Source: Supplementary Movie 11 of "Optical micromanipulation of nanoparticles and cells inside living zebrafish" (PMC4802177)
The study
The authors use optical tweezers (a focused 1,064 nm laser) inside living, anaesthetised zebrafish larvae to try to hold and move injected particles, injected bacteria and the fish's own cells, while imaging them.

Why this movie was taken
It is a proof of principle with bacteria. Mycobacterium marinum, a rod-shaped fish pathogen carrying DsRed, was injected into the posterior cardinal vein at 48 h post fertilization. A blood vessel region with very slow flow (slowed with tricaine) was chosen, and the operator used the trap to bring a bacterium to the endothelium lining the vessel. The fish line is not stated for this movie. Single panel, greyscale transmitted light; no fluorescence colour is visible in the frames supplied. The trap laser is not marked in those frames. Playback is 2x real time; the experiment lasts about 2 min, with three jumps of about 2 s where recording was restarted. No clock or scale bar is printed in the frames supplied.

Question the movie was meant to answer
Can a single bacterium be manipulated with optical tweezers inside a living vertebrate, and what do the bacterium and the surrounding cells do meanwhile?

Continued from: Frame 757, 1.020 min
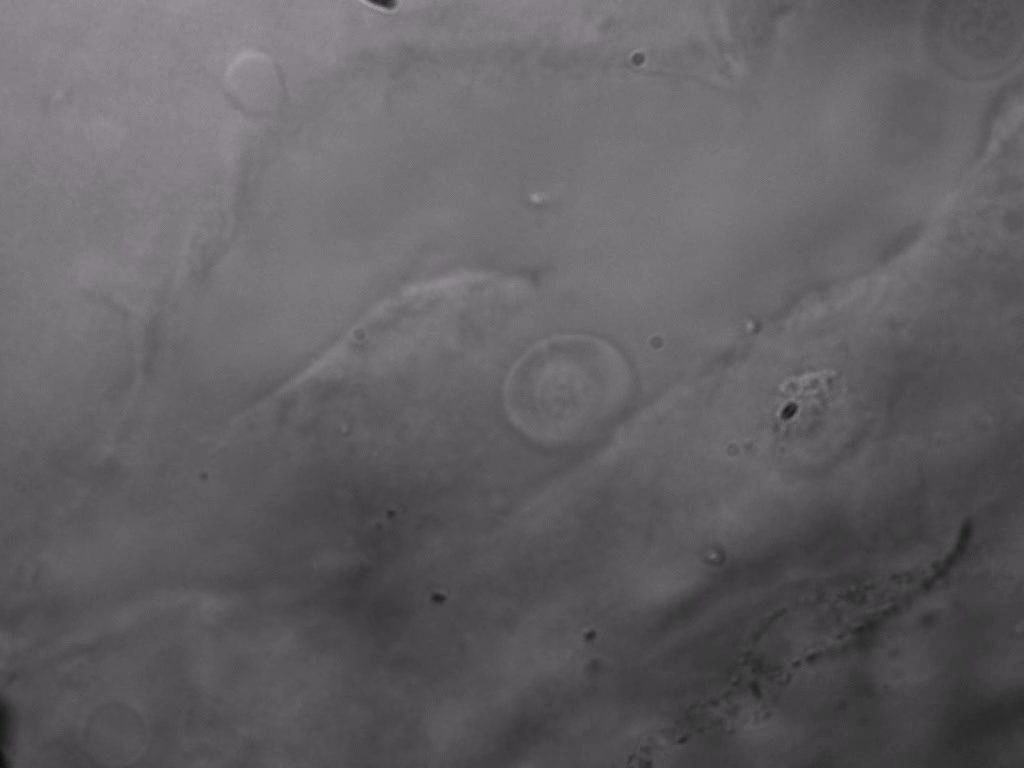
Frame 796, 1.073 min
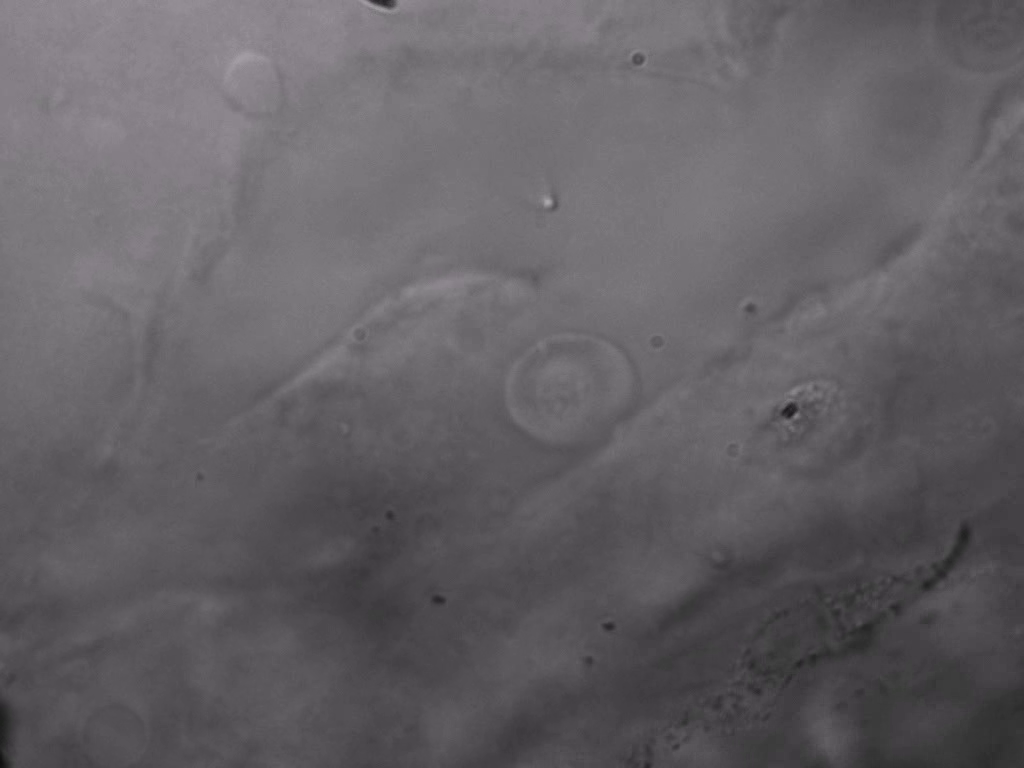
The bacterium comes off the endothelium again, so the longer hold there also left no bond strong enough to keep it in place. Within about 3 s it leaves the lining, is brought back for a moment, when it brightens, and leaves again, ending roughly 0.15 red-cell diameter away, end-on just inside the lumen. The red cell barely moves, while the untrapped rod turns from side-on to end-on and drifts about a tenth of a diameter, so the trap remains the best explanation for these movements. The bacterium's bright-to-dark change probably reflects a small change in depth. The lining forms no tether or cup.

The granular cell stays in place on the far side of the wall, but its granules spread from the wall-side cluster back over the rounded body. This supports turning or internal rearrangement over pursuit, although refocusing probably contributes. Deeper in the tissue, an elongated granular cell now shows a smooth oval area, perhaps its nucleus; this gradual change is probably mostly focus too.

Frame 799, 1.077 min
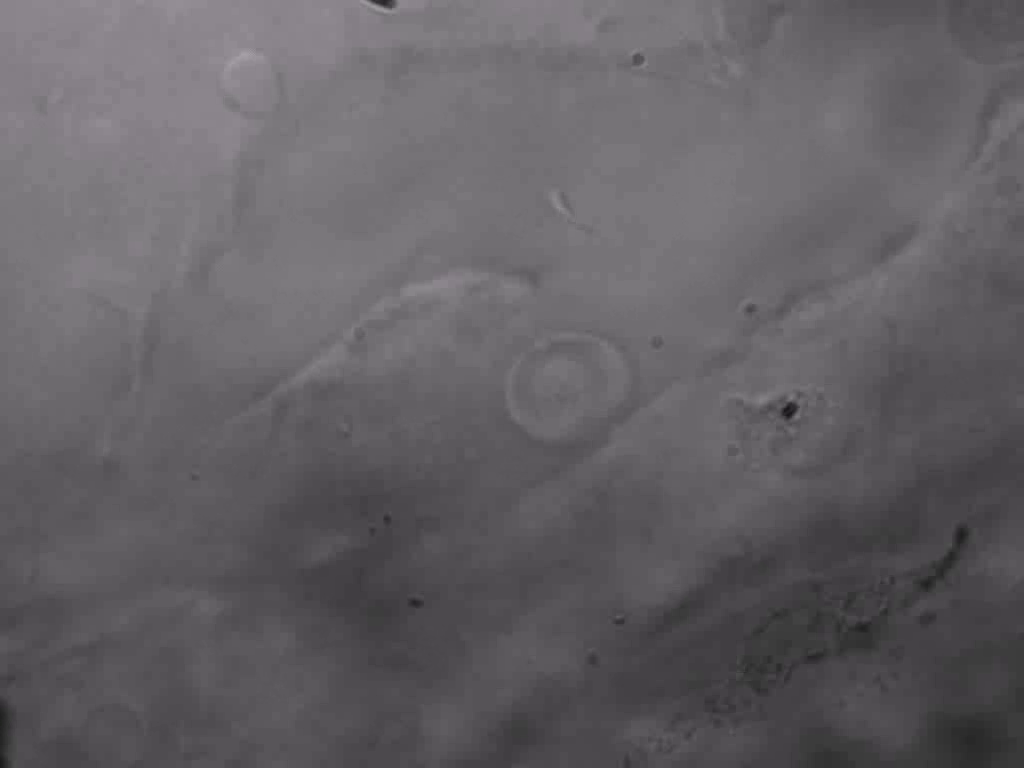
The granular cell changes shape across what is almost certainly another recording gap of about 2 s, since many cells and particles shift at once, too far for the 0.2 s between labels. Its granules now reach roughly 0.4 red-cell diameter farther toward the endothelium, ending in an irregular bright edge, while its rounded outline persists behind. Granules streaming into a new lobe would fit a leukocyte extending a pseudopod, but 3–4 µm in 2 s would be fast, so refocusing or rolling probably contributes. The lobe ends hardly closer to the bacterium, giving no fresh support for pursuit.

The bacterium ends the gap where it began, end-on beside the lining. Meanwhile the untrapped rod swings side-on, the red cell tilts, and two particles near the lower wall drift in opposite directions by about 0.1–0.2 diameter. Continued trapping explains this best, although new adhesion would look the same until the bacterium is pulled or released. The lining shows no cup or protrusion.

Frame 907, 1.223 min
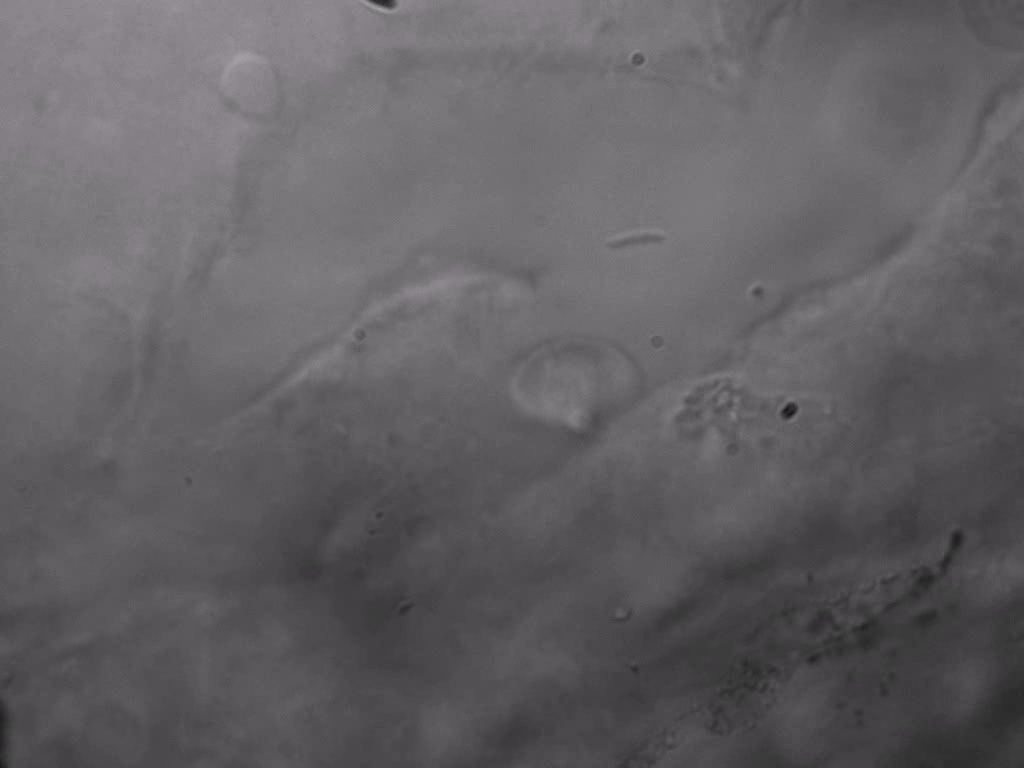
The granular cell is probably crawling. Over about 9 s its granules advance steadily, without a jump, by roughly half a red-cell diameter along the far side of the endothelium. A paler, smoother rear still trails behind, so the cell lengthens as a leukocyte does when granule-rich cytoplasm streams into a new pseudopod. This strengthens the pseudopod reading over the refocusing or rolling I favoured last time, though focus still affects the granules' contrast. The front heads past the bacterium rather than toward it, which again argues against pursuit.

The bacterium makes another failed contact: it is brought about 0.15 diameter to the lining, lingers there for a second or two and brightens, then withdraws about 0.3 diameter into the lumen within a few seconds. No tether or cup follows.

The untrapped rod turns fully side-on, slender and slightly curved like a mycobacterium, and drifts steadily about 0.6 diameter, suggesting weak local flow. The red cell tilts into a cup-like profile, barely moving.

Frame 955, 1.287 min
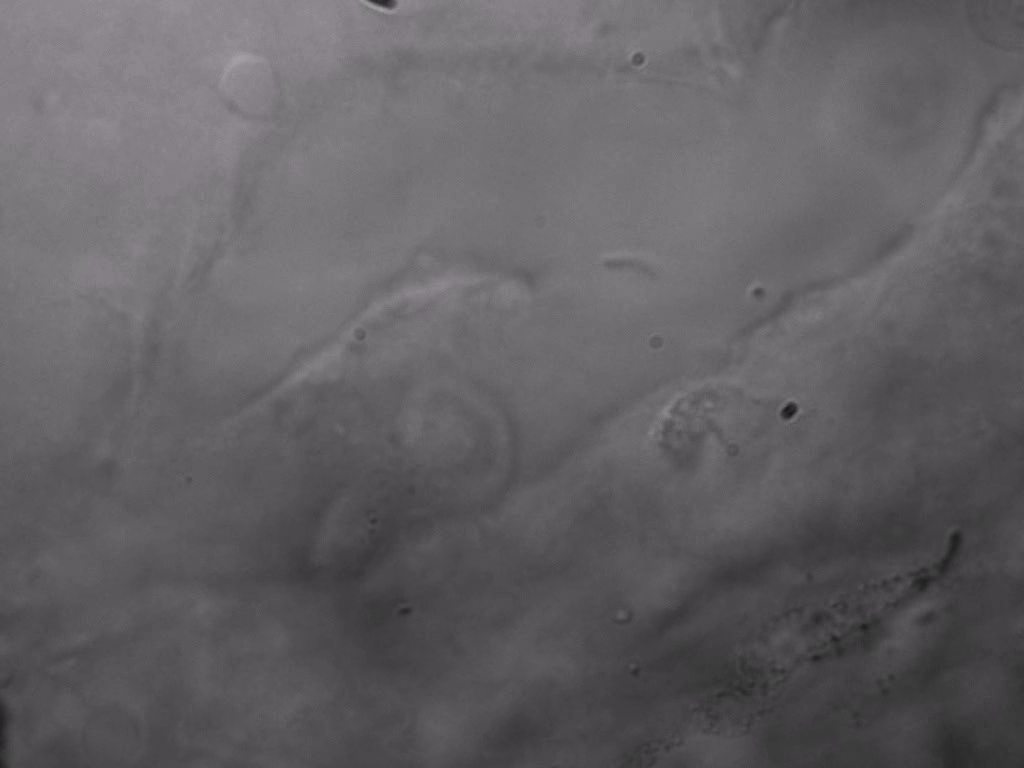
A local current, or release from a weak hold on the wall, now carries the red cell away from the bacterium. Over the first minute or so this cell had crept slowly the other way, by a little over one diameter in all; now it travels about one cell diameter back in 3–4 s toward the space between spindle and lining, mostly in the first 2 s, rounding up and blurring as it turns and changes depth. One edge is drawn to a point just before it goes, which fits a weak attachment letting go. The vessel borders stay put, so this is not a stage shift. The untrapped rod moves only about 0.2 diameter, tilting partly out of focus, so flow has not surged across the whole lumen.

Meanwhile the bacterium stays end-on beside the endothelium with no measurable shift. This fits continued confinement, though slow flow near the wall or new adhesion could also contribute. No cup or tether forms.

The granular cell's front advances another 0.15–0.2 diameter along the far side of the wall, away from the bacterium. Its granules now form a crescent around a smoother region, possibly the nucleus, consistent with crawling and cytoplasm streaming forward.

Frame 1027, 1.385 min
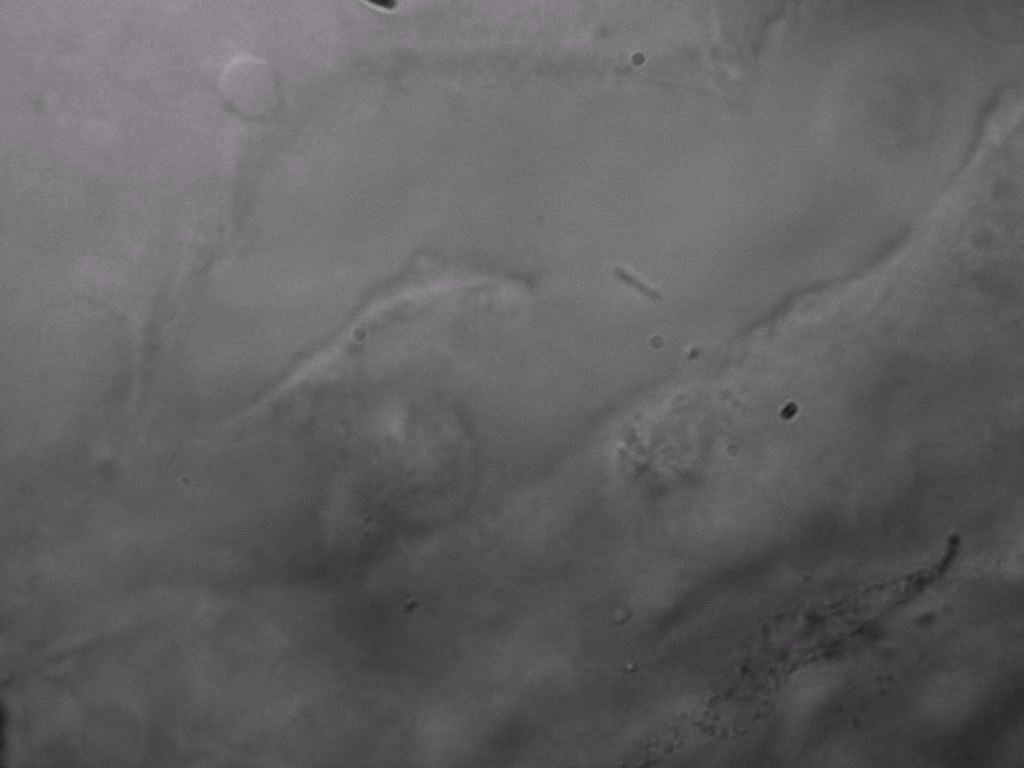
The bacterium's stillness beside the endothelium was confinement, not adhesion: it now leaves readily and is steered along the vessel wall toward the stretch opposite the granular cell. It covers about one red-cell diameter in under 2 s, then reverses by about a fifth and brightens beside the lining, moves off slightly, and is brought back to brighten a second time about 2 s later before coming off once more. Flow alone explains this poorly, because the untrapped rod only turns and shifts about 0.2 diameter, and the red cell, still blurring as it changes depth, drifts slowly. The repeated touch-and-leave suggests the operator is testing the wall; each brightening suggests a change in depth, so contact remains unproven.

The granular cell keeps crawling, its front advancing roughly 0.3–0.4 diameter along the far side of the wall. Its granules disperse from the crescent, probably through streaming plus some defocus. It does not turn toward the nearby bacterium, and the endothelium forms no visible tether or cup.

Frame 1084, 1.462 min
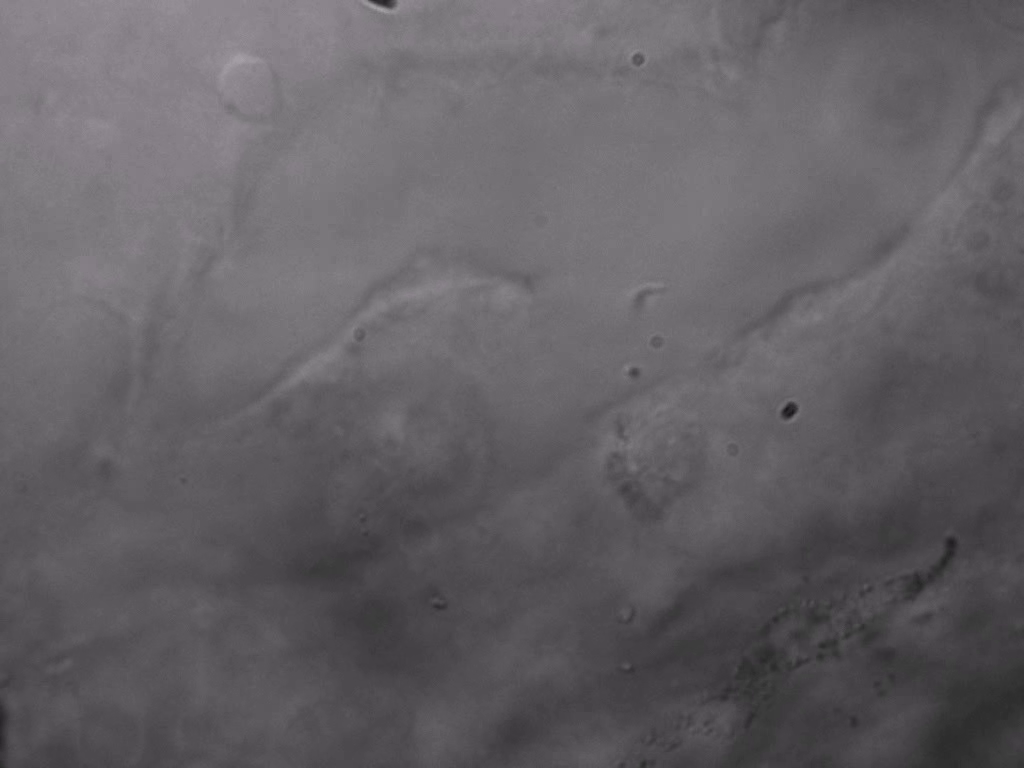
The operator now brings the bacterium alongside the granular cell, with the endothelial wall still apparently between them. After a brief brightening beside the lining, the bacterium leaves and travels along the wall by just under half a red-cell diameter in about 2 s. It then sits end-on just inside the lumen for the last 1.5 s or so. Nothing at the wall held it, so that contact also failed to become adhesion. The untrapped rod shifts only about a tenth of a diameter while tilting into a curved, hooked profile, so steering again explains the path better than flow.

The granular cell's granules regather as a dark crescent at its front and side, around a smoother rounded region that is probably the nucleus. The front edges forward about 0.2 diameter. This return suggests that the earlier dispersal was temporary, through streaming or focus. The cell keeps its course, and I see no extension crossing the lining toward the bacterium, although a few seconds beside it is a short test.

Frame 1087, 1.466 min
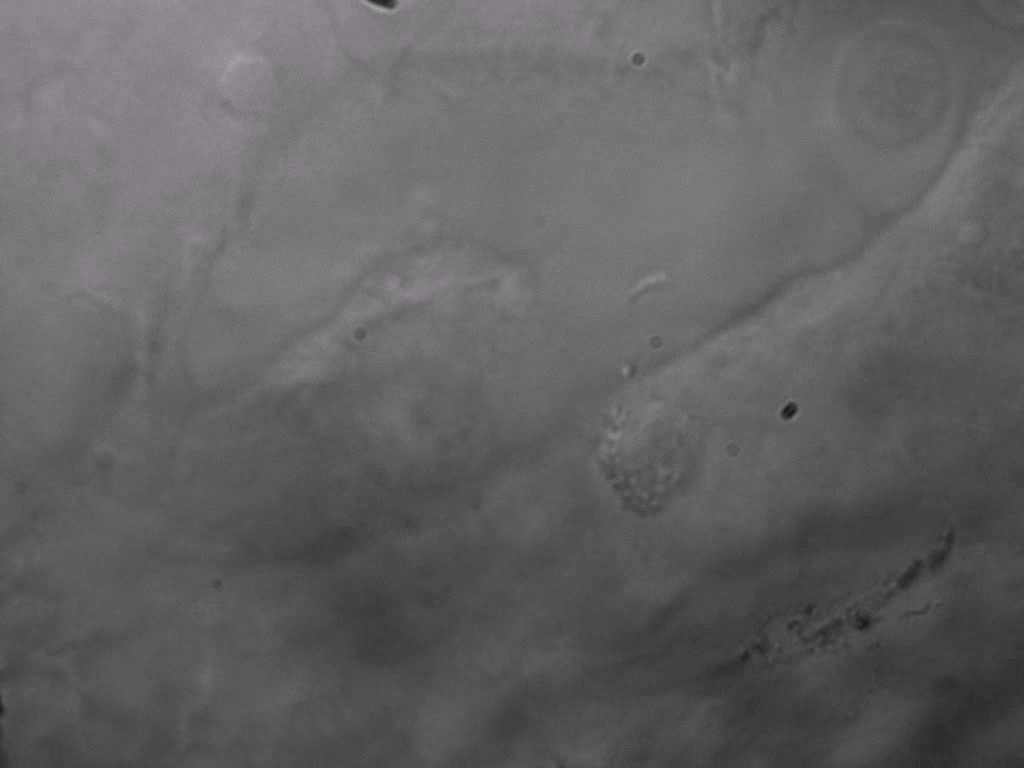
This is almost certainly the third recording gap of about 2 s, with a change of focal plane: the fine texture of all the tissue changes at once while the main vessel borders stay in place, so most differences here are not cell responses.

Across the gap the bacterium stays beside the granular cell, shifted by less than a tenth of a red-cell diameter and now bright and slightly elongated. It may have tilted or changed depth. The untrapped rod straightens from its hooked profile and shifts about a tenth of a diameter, so continued trapping still fits, though adhesion remains untested.

The lining is now sharper and can be followed as a clear edge as far as the bacterium, but it fades just beyond, beside the granular cell's leading side. The endothelium therefore probably still separates the two, but this view cannot show that the barrier is complete where the cell's front lies. The granular cell hardly moves, and its crescent resolves into separate granules around its front and side. No extension clearly crosses the wall. The elongated cell deeper in the tissue narrows to a dark, granular strand, probably another optical section; its dark granules make a pigment cell possible.

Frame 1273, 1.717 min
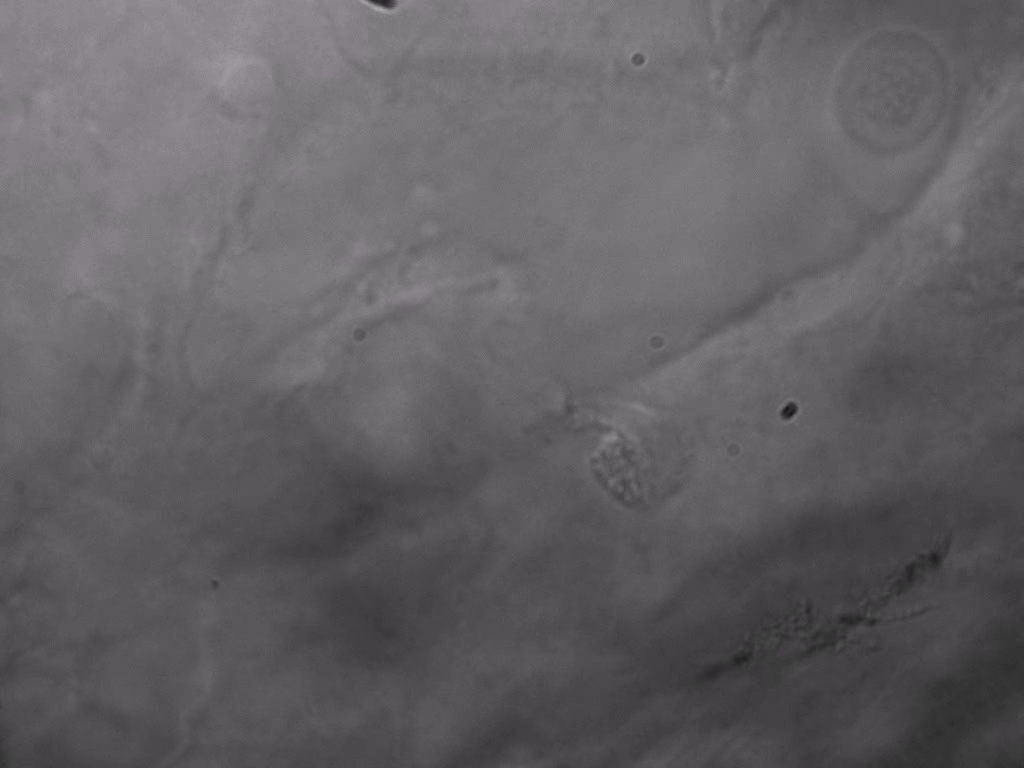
The granular cell pushes a thin protrusion out beside the bacterium. For most of the interval its body barely moves, but in the last 5 s or so curved folds appear at its leading side, advance by about a third of a red-cell diameter in roughly 2.5 s, and come to lie on the luminal side of the faded wall line. Refocusing contributes, since the red cell near the far wall also sharpens, and a lifted endothelial fold is possible; but an edge that grows while the body stays still fits a leukocyte's ruffle or pseudopod better. The granules draw into a compact oval on the side nearest the bacterium, with a smooth, probably nuclear region behind.

The operator meanwhile keeps bringing the bacterium to this spot. After about 3.5 s without moving, it goes along the lining in steps, roughly half a red-cell diameter in all, repeatedly dipping toward the cell and backing off by 0.1–0.2 diameter as it tilts and lengthens. Once the folds are there it is brought to them, withdrawn for a moment, and brought back, dimming as if pushed out of focus. The withdrawal shows that this first encounter did not hold it. Contact in depth and uptake are not shown; a response of the cell to the bacterium is plausible but unproven.

The untrapped rod, about twice as long, drifts about 0.4 diameter in a similar direction and then fades from view, so local flow may add to the slow displacement, but it does not explain the in-and-out steps.

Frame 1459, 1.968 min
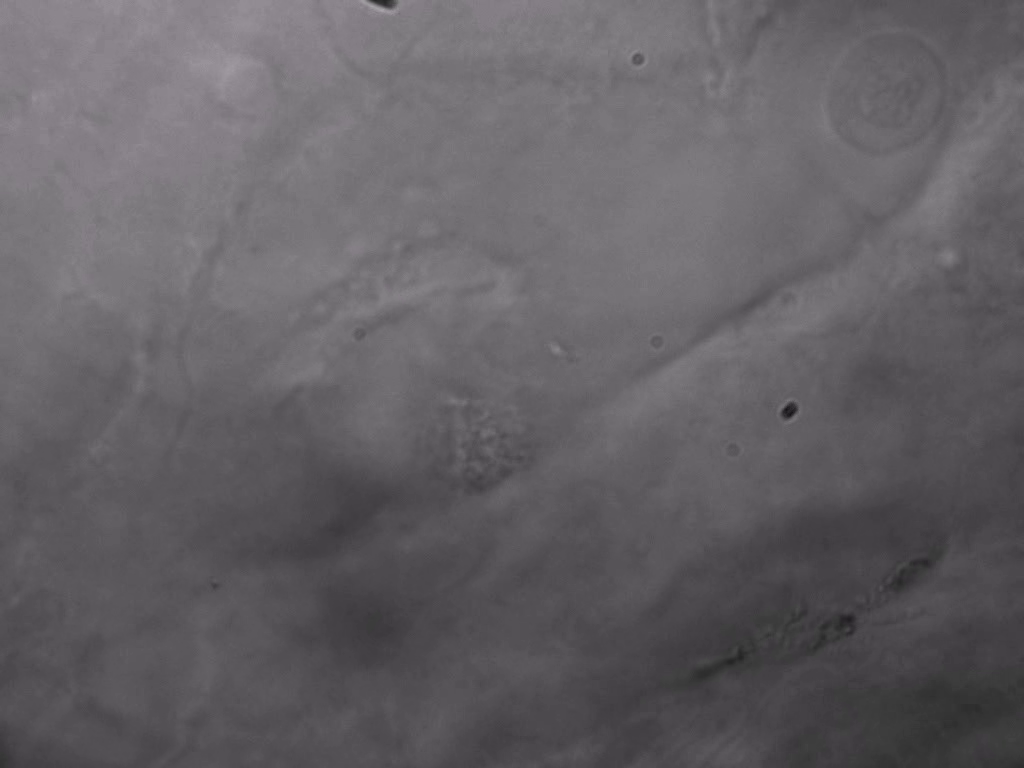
The granular cell squeezes forward like an amoeboid leukocyte, probably through a narrow gap in or beside the endothelium. It sends out a broad lobe where the folds were, so those folds were probably its leading edge. Granules then fill the lobe while others remain behind, giving two masses joined at a waist. Within about 4 s more, the rear shrinks to a tapering tail and the granules gather ahead. They end just over one red-cell diameter away, roughly 0.7–0.8 µm/s at the assumed size. The nearly stationary red cell argues against flow carrying it. The cell now appears on the luminal side of the wall's line, so it may have crossed into the vessel, although overlap in depth could mimic this.

The bacterium is offered to this cell and does not stick. In the first 4 s it sits on the young lobe, is pulled back, is brought to the lobe again until it blurs, and is withdrawn into the lumen. It then holds a nearly fixed place and tilt for about 8 s while the cell moves past it, so no uptake or pursuit follows. I can follow it throughout, and its short length sets it apart from the longer untrapped rod.

About 2.5–3 s before the end of the interval its hold loosens: it swings side-on, turns repeatedly and wanders, ending about 0.25 diameter away. That fits a trap switched off or weakened, and it means that nothing on the endothelium or the cell was holding it.

